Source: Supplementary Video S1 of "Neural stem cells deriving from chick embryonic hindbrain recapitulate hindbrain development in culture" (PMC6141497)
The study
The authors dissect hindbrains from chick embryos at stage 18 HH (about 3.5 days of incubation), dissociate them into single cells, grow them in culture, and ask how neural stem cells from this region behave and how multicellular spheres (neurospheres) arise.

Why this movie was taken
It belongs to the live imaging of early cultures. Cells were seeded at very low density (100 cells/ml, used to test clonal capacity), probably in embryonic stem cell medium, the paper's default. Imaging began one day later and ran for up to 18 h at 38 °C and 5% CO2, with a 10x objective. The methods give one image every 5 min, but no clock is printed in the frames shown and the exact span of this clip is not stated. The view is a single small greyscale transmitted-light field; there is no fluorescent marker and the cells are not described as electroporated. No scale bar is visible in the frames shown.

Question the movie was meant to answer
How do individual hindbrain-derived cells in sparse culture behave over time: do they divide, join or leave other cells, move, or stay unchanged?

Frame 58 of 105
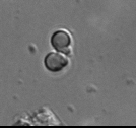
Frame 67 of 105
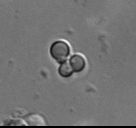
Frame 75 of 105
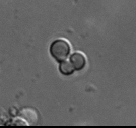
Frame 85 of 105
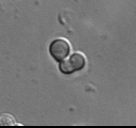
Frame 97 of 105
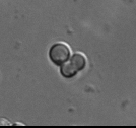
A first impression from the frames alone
The candidate division looks like a lobe inflating at one pole and stalling, rather than ordinary cytokinesis. Seen: the second body starts as a small clear lobe exactly where the dense folded tip was (58). It sits beside a nearly full-sized cell (60), and the two become near-equal by about 63. The waist then softens (85), sharpens (97) and is still roughly two-thirds of lobe width at 105. At the methods' 5 min per image, which is assumed here, that is more than 3 h without closure. Established: an animal-cell furrow usually forms at the equator between separated chromosomes and closes within tens of minutes. Inference: eccentric inflation followed by an oscillating, open waist fits a volume-exchanging bleb, failed or stalled cytokinesis, or polar instability during a real division. I therefore now favour division less than my notes did. If the caption's 'single cell dividing' refers to this event, shape alone may overcount divisions in clonal assays.

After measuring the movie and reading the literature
Two-lobed "dividing" brain cell never visibly separates
In this movie one cultured chick hindbrain cell swells out a side lobe that grows to match its body and is not seen to come apart by the end, but a control measurement shows the movie cannot tell a bleb from a real division.

The deciding tests come first. Whether the two lobes hold separate nuclei or share cytoplasm cannot be tested in this unlabelled movie. The one available proxy for an open waist, fading of the dark line between the lobes, failed its control: the line between the upper cell and lobe A, which began as different cells, fades equally (64 to 7 at frames 67-91, against 41 to 6). Stalled division or bleb is therefore undecided.

What is seen is one event in one of two cells. At frames 57-59 the lower cell's right end is a dark folded tip. At 60 a small clear lobe stands there beside a nearly full-sized cell, and by 62-64 the lobes are near-equal. Radius goes from about 8.5-9.3 px to two lobes of about 6-7 px, so one cell's contents were shared out from an eccentric start. No clear separation is seen in the 42 frames after 63 (3.5 h if the stated 5 min holds). The free-side notch shrinks from 2.2 px at 68 to under 1 px by 85-97 and reads 1.7-3.3 px at 99-105, but the trio turns at 98-99, so tilt may explain this. The claimed two-thirds waist could not be measured reliably.

The neighbour gives useful context. From about frame 38 it puts out lobes on both sides, looks like three bodies at 43-46, and is one round body with a small tip by 55-58. So, in one of two cells, division-like outlines reversed. Against treating the later event as the same, its inter-lobe line at 67 (41) exceeds every measured frame of the neighbour's reversible lobes (at most 19), though it is below that of separate cells (61-82).

The first reader asked whether the paper's "single cell dividing" is this event. Fig. 2A seems instead to show the neighbour's blebbing. I put that at 75%: it was matched by eye and the printed times do not fit one clock. The supplement adds only the legend.

I lean to a large bleb or cortical partition at 45%, with real division close behind at 35% and failed cytokinesis at 15%. Long-lived large blebs in dissociated progenitors are known (PMC4328143), as are blebs in dissociated stem cells (PMC6414319) and recovery from blebbing (PMC10329692). None of the 2 other movies opened repeats the event; in S2 a cell becomes two unlike bodies still joined over 10 frames later, so staying joined is not special to this cell. What remains is a caution about this one movie: its outlines alone do not establish division, or rule it out.

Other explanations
1. Real division with polar instability, daughters then pressing together (about 35%). For: near-equal lobes, strong line at 65-70, and the neighbour contact fades the same way, so fading fits adhesion or tilt. In S2 a cell called dividing also stays joined for over 10 frames. Against: eccentric start, no visible separation in 105 frames, no chromatin seen.
2. Failed or regressing cytokinesis (about 15%). For: notch shrinks 68-97. Against: notch seen again at 99-105; line fading uninformative.
3. The upper cell's residual bleb (49-56) reinflated or was handed over (about 5%). For: same place. Against: it shrinks before 57 and the lower cell loses size.
4. Stress or death as a cause of the blebbing, compatible with the above: violent blebbing then smooth outlines and less change. No marker; living cells also bleb (PMC6414319, PMC10329692).
5. Artefact alone: below 2% for the lobe; likely contributor (tilt, focus) to the changing notch and line.

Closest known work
Nearest: PMC4328143 (opened in passages): dissociated zebrafish progenitors turn into pear-shaped "stable-bleb" cells in serum or LPA, reversibly, also in suspension. Same: one large long-lived lobe on an embryonic progenitor. Differs: fish; contractility shown; not lobes of near-equal size. Left as new: at most one candidate in chick hindbrain culture, mechanism untested.
PMC6414319 (opened in passages): dissociated human embryonic stem cells make large dynamic blebs, later apoptotic blebs if unattached. Differs: formed in about 8 s, several per cell.
PMC10329692 (opened in passages): stressed neuronal cells recover from profound blebbing. Differs: ethanol, cell lines.
PMC6141497 (source, opened in passages): same movie, called division.
PMC3367915 and PMC6391022 (abstracts only): neural progenitors adhere within about 5 s; blebs inflate by redistribution at constant cell volume.
No paper on blebs miscounted as divisions in neurosphere assays was found, in a title-and-abstract search of open papers.

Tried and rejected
Line fading as evidence of a reopening waist: rejected by the upper-cell/lobe-A control, which fades equally. Full-width waist tracing: upper edge jumps to neighbour or inter-lobe line. Gradient masks merged pair and debris; circle fitting saturated and lost lobes; dark-threshold masks fragmented. Notch and line values depend on hand-placed, interpolated centres; 1 px jitter moves the A-B line by roughly +/-5-10. The notch has no known-separate control. Figure not on disk for registration. My first report called the S2 bodies similar; at higher zoom they differ in darkness.

